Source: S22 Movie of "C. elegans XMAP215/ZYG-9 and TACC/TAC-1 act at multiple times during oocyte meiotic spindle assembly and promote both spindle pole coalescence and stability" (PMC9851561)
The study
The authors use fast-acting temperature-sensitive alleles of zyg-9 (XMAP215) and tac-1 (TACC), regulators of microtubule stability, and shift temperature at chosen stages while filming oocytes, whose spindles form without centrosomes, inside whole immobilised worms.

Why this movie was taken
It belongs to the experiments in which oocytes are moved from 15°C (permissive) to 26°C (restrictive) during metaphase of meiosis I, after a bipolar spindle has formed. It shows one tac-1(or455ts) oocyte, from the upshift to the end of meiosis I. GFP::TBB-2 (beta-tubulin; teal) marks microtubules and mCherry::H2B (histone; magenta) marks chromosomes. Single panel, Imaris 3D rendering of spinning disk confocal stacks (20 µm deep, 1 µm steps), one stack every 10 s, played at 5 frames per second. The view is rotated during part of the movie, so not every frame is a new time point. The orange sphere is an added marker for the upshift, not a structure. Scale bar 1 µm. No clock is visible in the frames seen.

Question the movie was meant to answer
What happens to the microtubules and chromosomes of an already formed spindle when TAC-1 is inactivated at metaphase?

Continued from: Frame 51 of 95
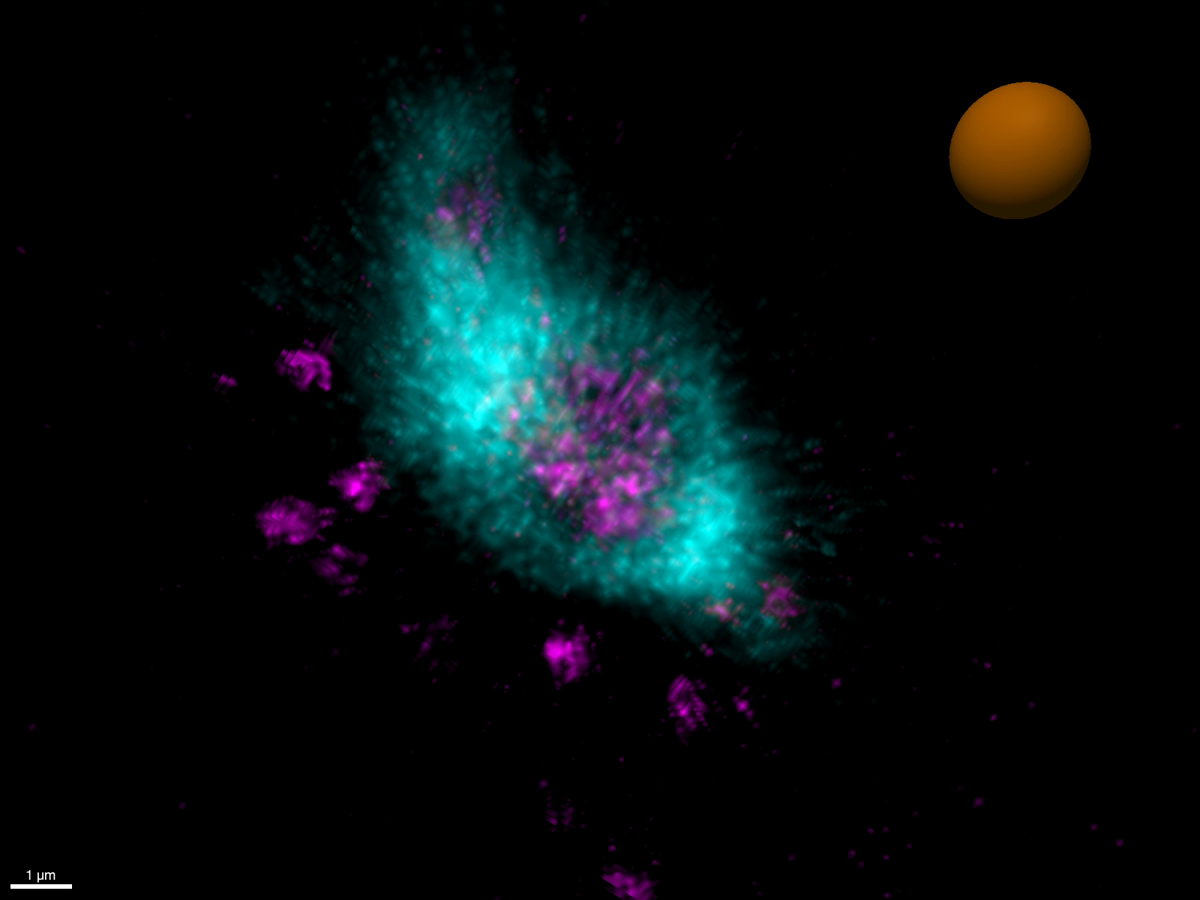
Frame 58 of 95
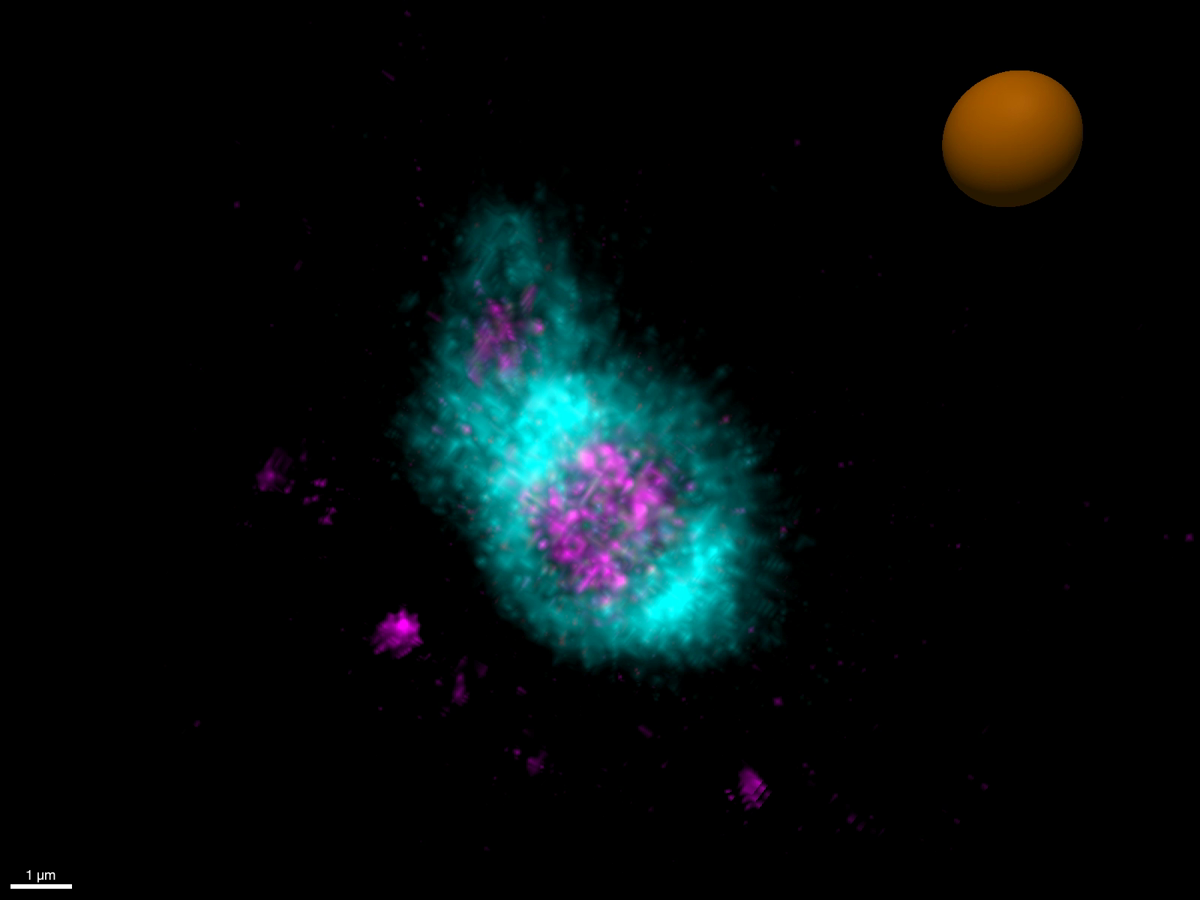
The spindle appears to be shortening along its axis while staying wide. The poles draw together steadily, from about 4.7 to 3.5 µm, and the misplaced chromosome moves from about 2.5 to 1.6 µm from the dominant pole, while the main body stays about 5 µm across. In wild-type oocytes the meiotic spindle shortens and rotates before anaphase, so this oocyte may be entering that phase despite impaired TAC-1. Poorly supported poles could also be collapsing inward. Tilt is a strong alternative: the mH2B group changes from a slanted band to a rounded ring, as bivalents look when viewed closer to end-on, and the outside nuclei shift too.

The microtubules still do not settle into two focused poles. The weak pole's GFP::TBB-2 becomes a bright curved cap against the chromosomes. The dominant pole spreads again, then shows a compact core only in the last step. The arm around the stray chromosome dims relative to the main body but persists. No chromosome sets separate.

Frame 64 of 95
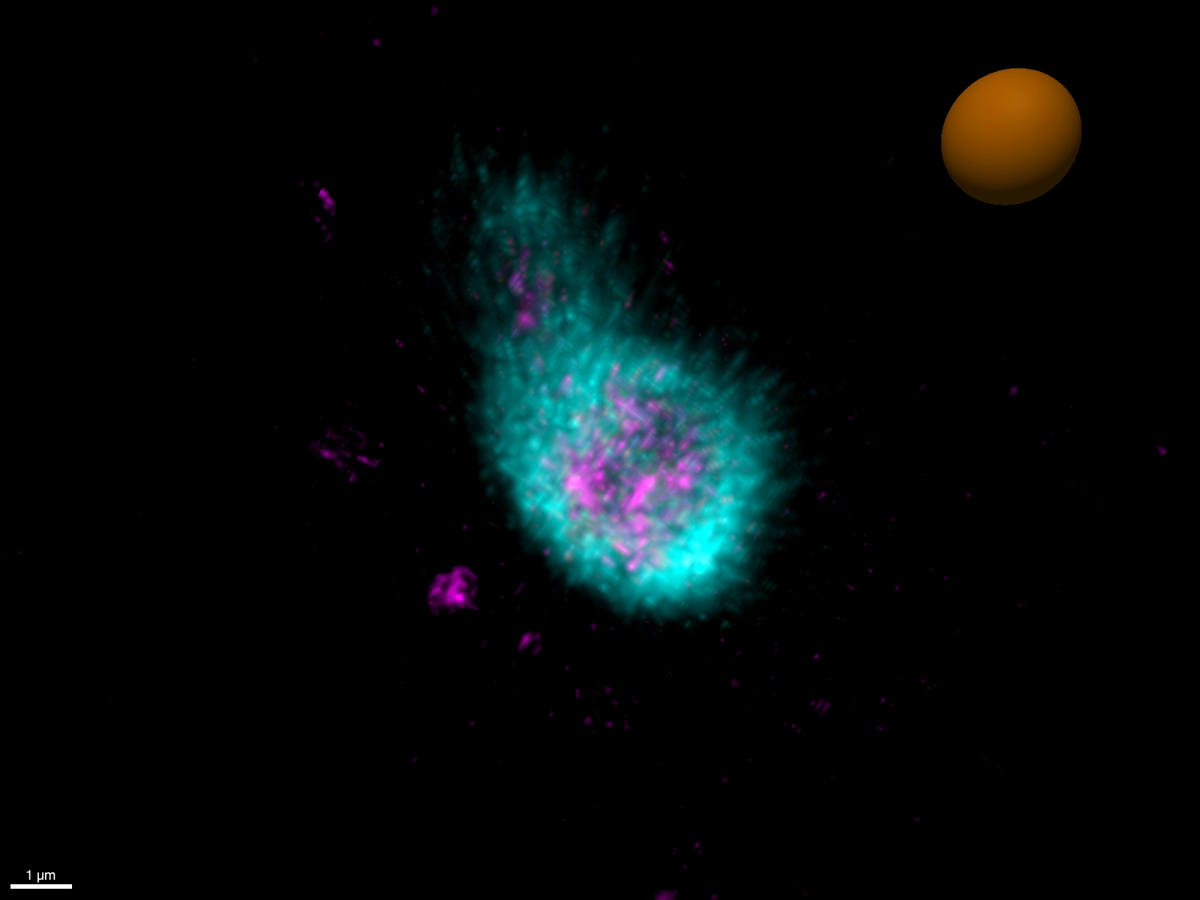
The spindle is becoming short and rounded, with its microtubules spread in a nearly continuous shell around the chromosomes rather than gathered at poles. Both poles still show as facing GFP::TBB-2 caps, about 3 µm apart instead of 3.5, and the projected spindle area falls by roughly 15%. The compact core seen at the once-dominant pole spreads in the first step, partly rebrightens once, then fades. The two caps are nearly equal through most of the interval, and only in the last step is the formerly weak one clearly brighter, by about a quarter. Control oocytes of the same study pass through a similar rounded shell before anaphase, so the loss of distinct poles here need not reflect impaired TAC-1. Normal pre-anaphase shortening explains it well, though tilt could contribute. One step adds no new image, so slightly less time passed than the frame count suggests.

The misplaced chromosome is what stays abnormal. It remains about 3.5 µm from the main group, enclosed in an arm that loses its broad shoulder and frays at its tip. The main bivalents stay in a rounded group about 2.5–3 µm across, overlapped by more microtubules. Anaphase separation is still not visible.

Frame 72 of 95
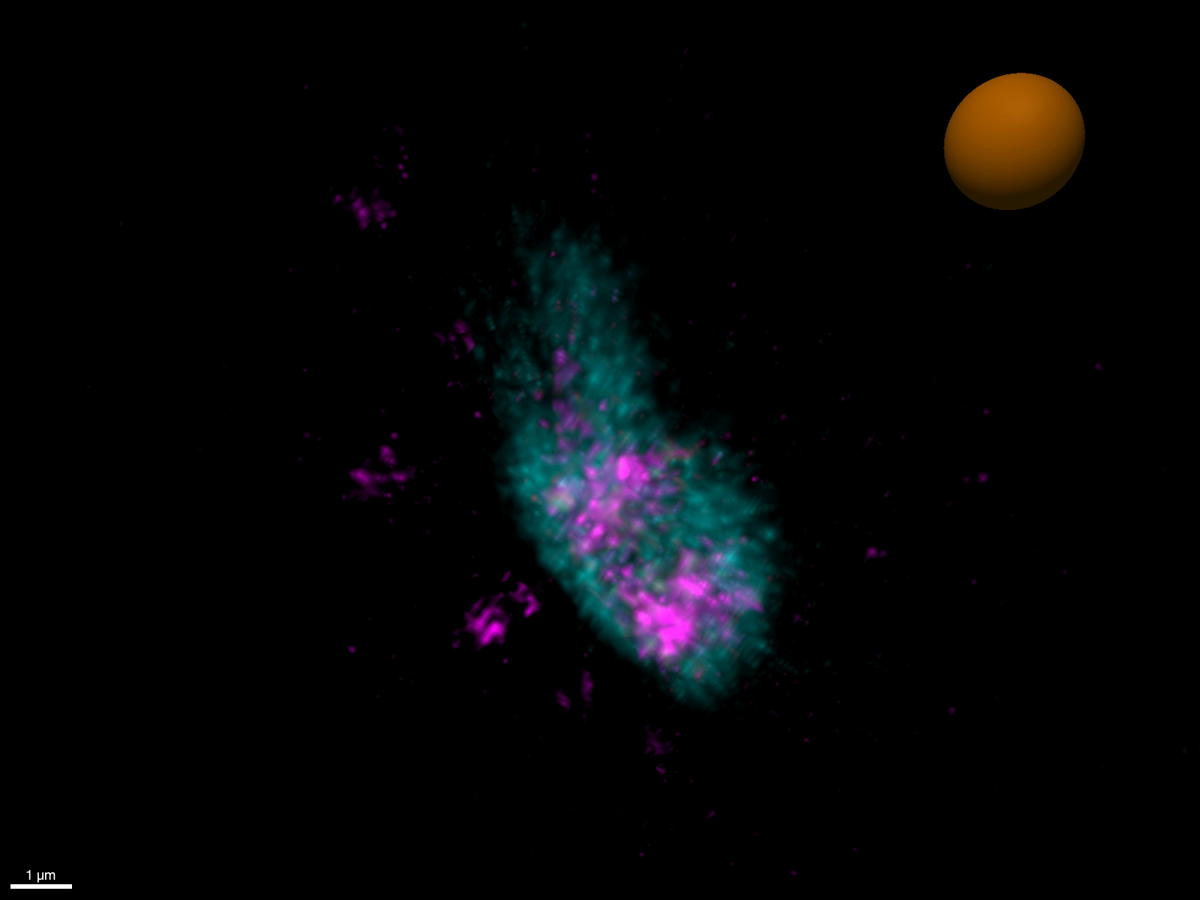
The oocyte has probably entered anaphase I despite impaired TAC-1. The main mCherry::H2B group first lengthens, then divides into two masses along the former pole-to-pole axis. A cleft is already present five frames before the end, and the centres of the two masses move from about 1.5 to 2.2 µm apart over roughly 50 s (if each frame is a new stack). Unlike the brief split I described earlier, this one lies along the axis, widens steadily and persists, so tilt alone is unlikely. It follows directly on the shortening of the spindle, as expected for the normal sequence.

The microtubules lose their last bright focus before the gap is clear, then GFP::TBB-2 dims throughout the spindle as its body narrows. Wild-type oocytes also lose pole microtubules at this stage, so this loss need not reflect TAC-1 inactivation. No dense array has yet formed between the sets.

The stray chromosome stays in its fading arm, beyond the nearer set. Segregation therefore starts with it still misplaced, though I cannot tell whether its homologs separate.

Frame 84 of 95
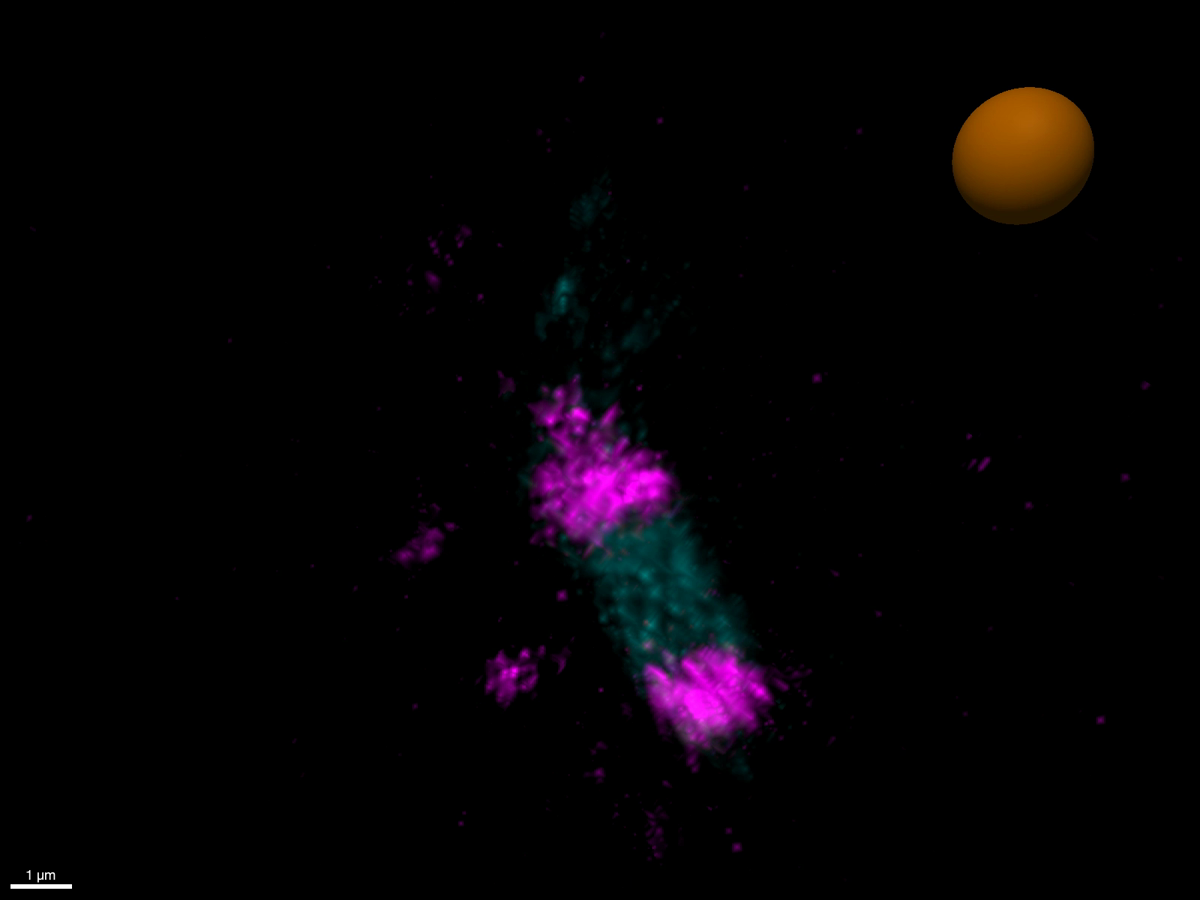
The oocyte is now clearly in anaphase I, with the two chromosome sets moving apart despite impaired TAC-1. Their centres go from about 2 to 4 µm apart over roughly 2 min (if each frame is a new stack), with little gain midway, where tilt could contribute. GFP::TBB-2 fades from around and beyond both sets, leaving a column about 2 µm wide between them. In other work on C. elegans oocytes, microtubules between the sets push them apart (PMC5684144); this column probably does the same, and the control oocyte of this study forms a similar one. The disorganised metaphase poles therefore did not prevent a bipolar anaphase array.

The stray chromosome no longer stands apart: its arm breaks down to wisps, and the nearer set gains an irregular mCherry::H2B tail on that side, while the far set stays compact. It has probably been drawn into the nearer set. If all its chromatin stayed there while the other five bivalents divided evenly, that set should hold about 1.4 times as much as the far one. Instead the two sets have nearly equal mCherry::H2B signal for most of this interval, and the nearer is only about a quarter brighter near the end. Unequal segregation is therefore possible but not shown, because depth and display saturation also affect brightness. No chromatin clearly lags between the sets.

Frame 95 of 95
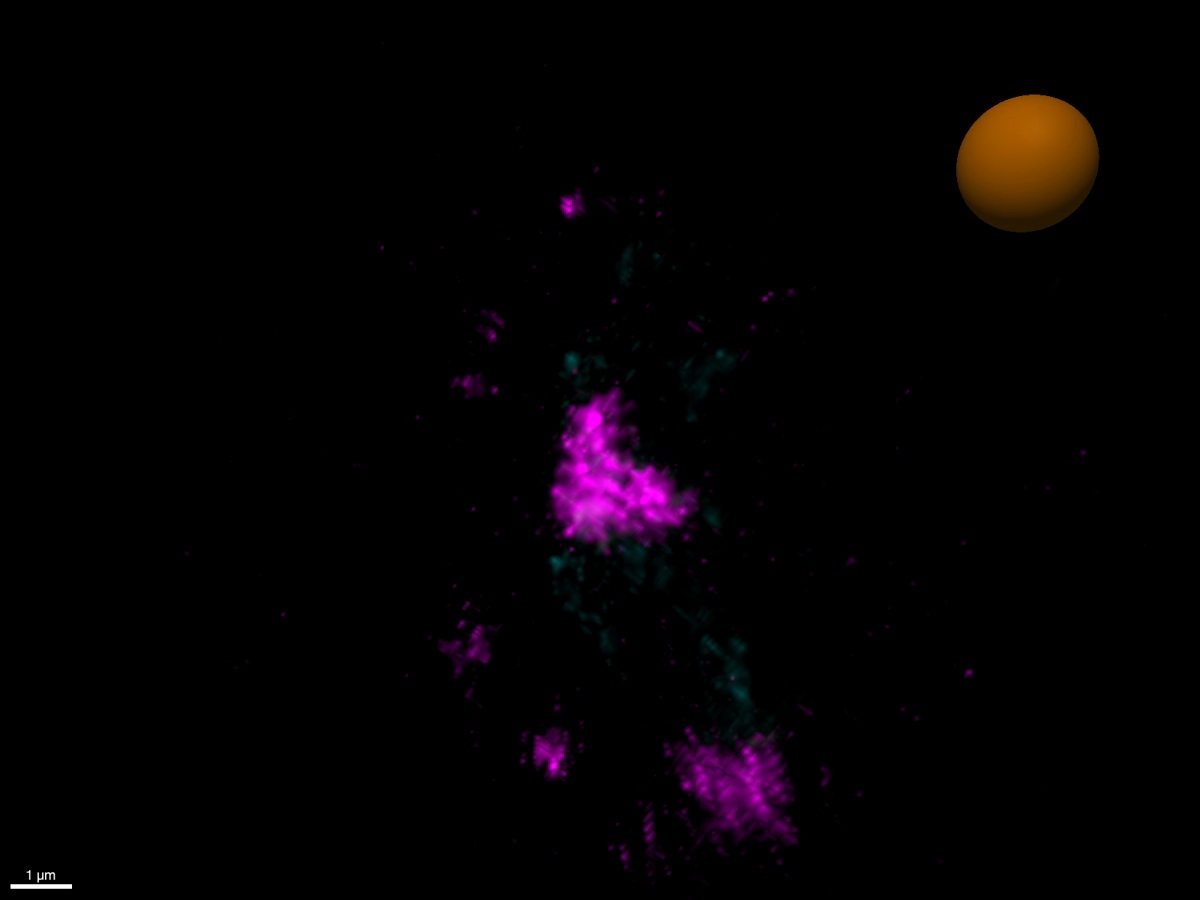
The oocyte carries anaphase I toward its end: the chromosome sets keep parting while the microtubules between them disassemble. Their centres go from about 4 to 5.5 µm apart over nearly 2 min (if each frame is a new stack). The GFP::TBB-2 column first lengthens as a continuous array, then thins and opens in the middle, leaving wisps beside each set. Wild-type oocytes also lose this array late in meiosis I, so its loss need not reflect TAC-1 inactivation. Sliding and elongation probably drove the earlier separation, but the last, small gain comes with few visible microtubules.

The nearer set keeps its tail and settles into an L-shaped mCherry::H2B mass without growing, at about 4.5–5 µm² in projection. The two sets come to look unequal mainly because the far one dims, losing roughly half its signal while the nearer set loses none. The far set is probably turning or sinking away from the objective, since chromatin would not be lost from it. The difference therefore does not show unequal segregation, although the tail still suggests that the stray chromosome joined the nearer set. No chromatin clearly lags between them. After the metaphase upshift, this oocyte lost pole focus and chromosome placement but still separated its chromosomes into two sets. Without a membrane marker, polar body extrusion cannot be judged.

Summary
*C. elegans* oocytes build meiotic spindles without centrosomes, so each pole depends on microtubule growth, turnover and crosslinking. TAC-1, with ZYG-9, regulates microtubule stability. Times run from the frame where the upshift marker appears, assume one stack per 10 s, and exclude the rotated view (frames 34–47) and one repeated image (frame 60).

The oocyte began with a roughly bipolar spindle around its chromosomes (frame 1). Over about 1.5–2.5 min the poles became strongly unequal, the weaker one splayed, and one chromosome came to lie beyond the dominant pole (frames 11–17). By about 5 min, microtubules enclosed that chromosome in an angled arm (frames 32–33). The dominant pole then lost its dense core (frame 49), the two poles evened out, and the spindle shortened from about 5 to 3 µm between poles and rounded up (frames 48–64).

At about 8.5–9 min the main chromosomes split along the axis (frames 67–72). The sets separated to about 4 µm by frame 84 and 5.5 µm by frame 95, about 13 min. Microtubules left the poles, formed an array between the sets, then disassembled. The stray chromosome probably joined the nearer set.

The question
Partly answered. After TAC-1 inactivation at metaphase, this spindle kept abundant microtubules but did not keep two stable, focused poles. One pole was up to about 1.8 times as bright as the other (frames 10–31), by a measure that gives at most about 1.4 in two control oocytes of the study; bright pixels saturate in all three movies. The weaker pole splayed (frames 14–19) and an extra arm formed (frames 32–58). One chromosome stayed outside the main group until anaphase, yet two chromosome sets still separated (frames 67–95). This fits other work in which removing ZYG-9 from finished spindles splits the poles, and TAC-1 depletion gives similar defects (PMC9757581). TAC-1 therefore seems needed for pole organisation and chromosome placement, but its impairment did not prevent anaphase.

Some changes should not be credited to TAC-1. Tubulin and histone brightened together (frames 14–17) and dimmed together (frame 24), as they also do in the control, so these swings are largely optical. The rounded microtubule shell before anaphase and the later loss of pole microtubules also occur in controls. The movie has one oocyte, little pre-shift record and uncertain tilt. It cannot tell whether microtubule growth, turnover or crosslinking failed.

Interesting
1. A microtubule arm enclosed the stray chromosome for several minutes (frames 32–70) and stayed around it when the view rotated. It may be an ectopic pole: in a zyg-9 oocyte of the same study, ASPM-1 marks an extra pole beside a poorly congressed bivalent. Chromatin may assemble microtubules locally, or a splayed pole may have carried the chromosome out. I am confident of the association, not the cause. Filming EBP-2 comets and ASPM-1 in this mutant could separate these.

2. At anaphase the line between the chromosome sets ran roughly parallel to the row of outside nuclei, with both sets about 3–3.6 µm from the nearest one (frames 84–95). In a control oocyte one set lay beside such a row and the other pointed away. The spindle may therefore have failed to rotate toward the cortex. Confidence is low, because depth is hidden in projection. A membrane marker and a rotated view at anaphase would test it.

3. The stray chromosome disappeared into the nearer set, which kept a tail (frames 76–95), yet the two sets had nearly equal histone signal when first separated (frames 74–81); later inequality came from dimming of the far set. Anaphase may gather misplaced chromosomes, but this movie does not show unequal segregation. Labelling individual chromosomes, quantifying histone in each set in the raw stacks, and counting chromosomes at meiosis II would show whether its homologs separated.

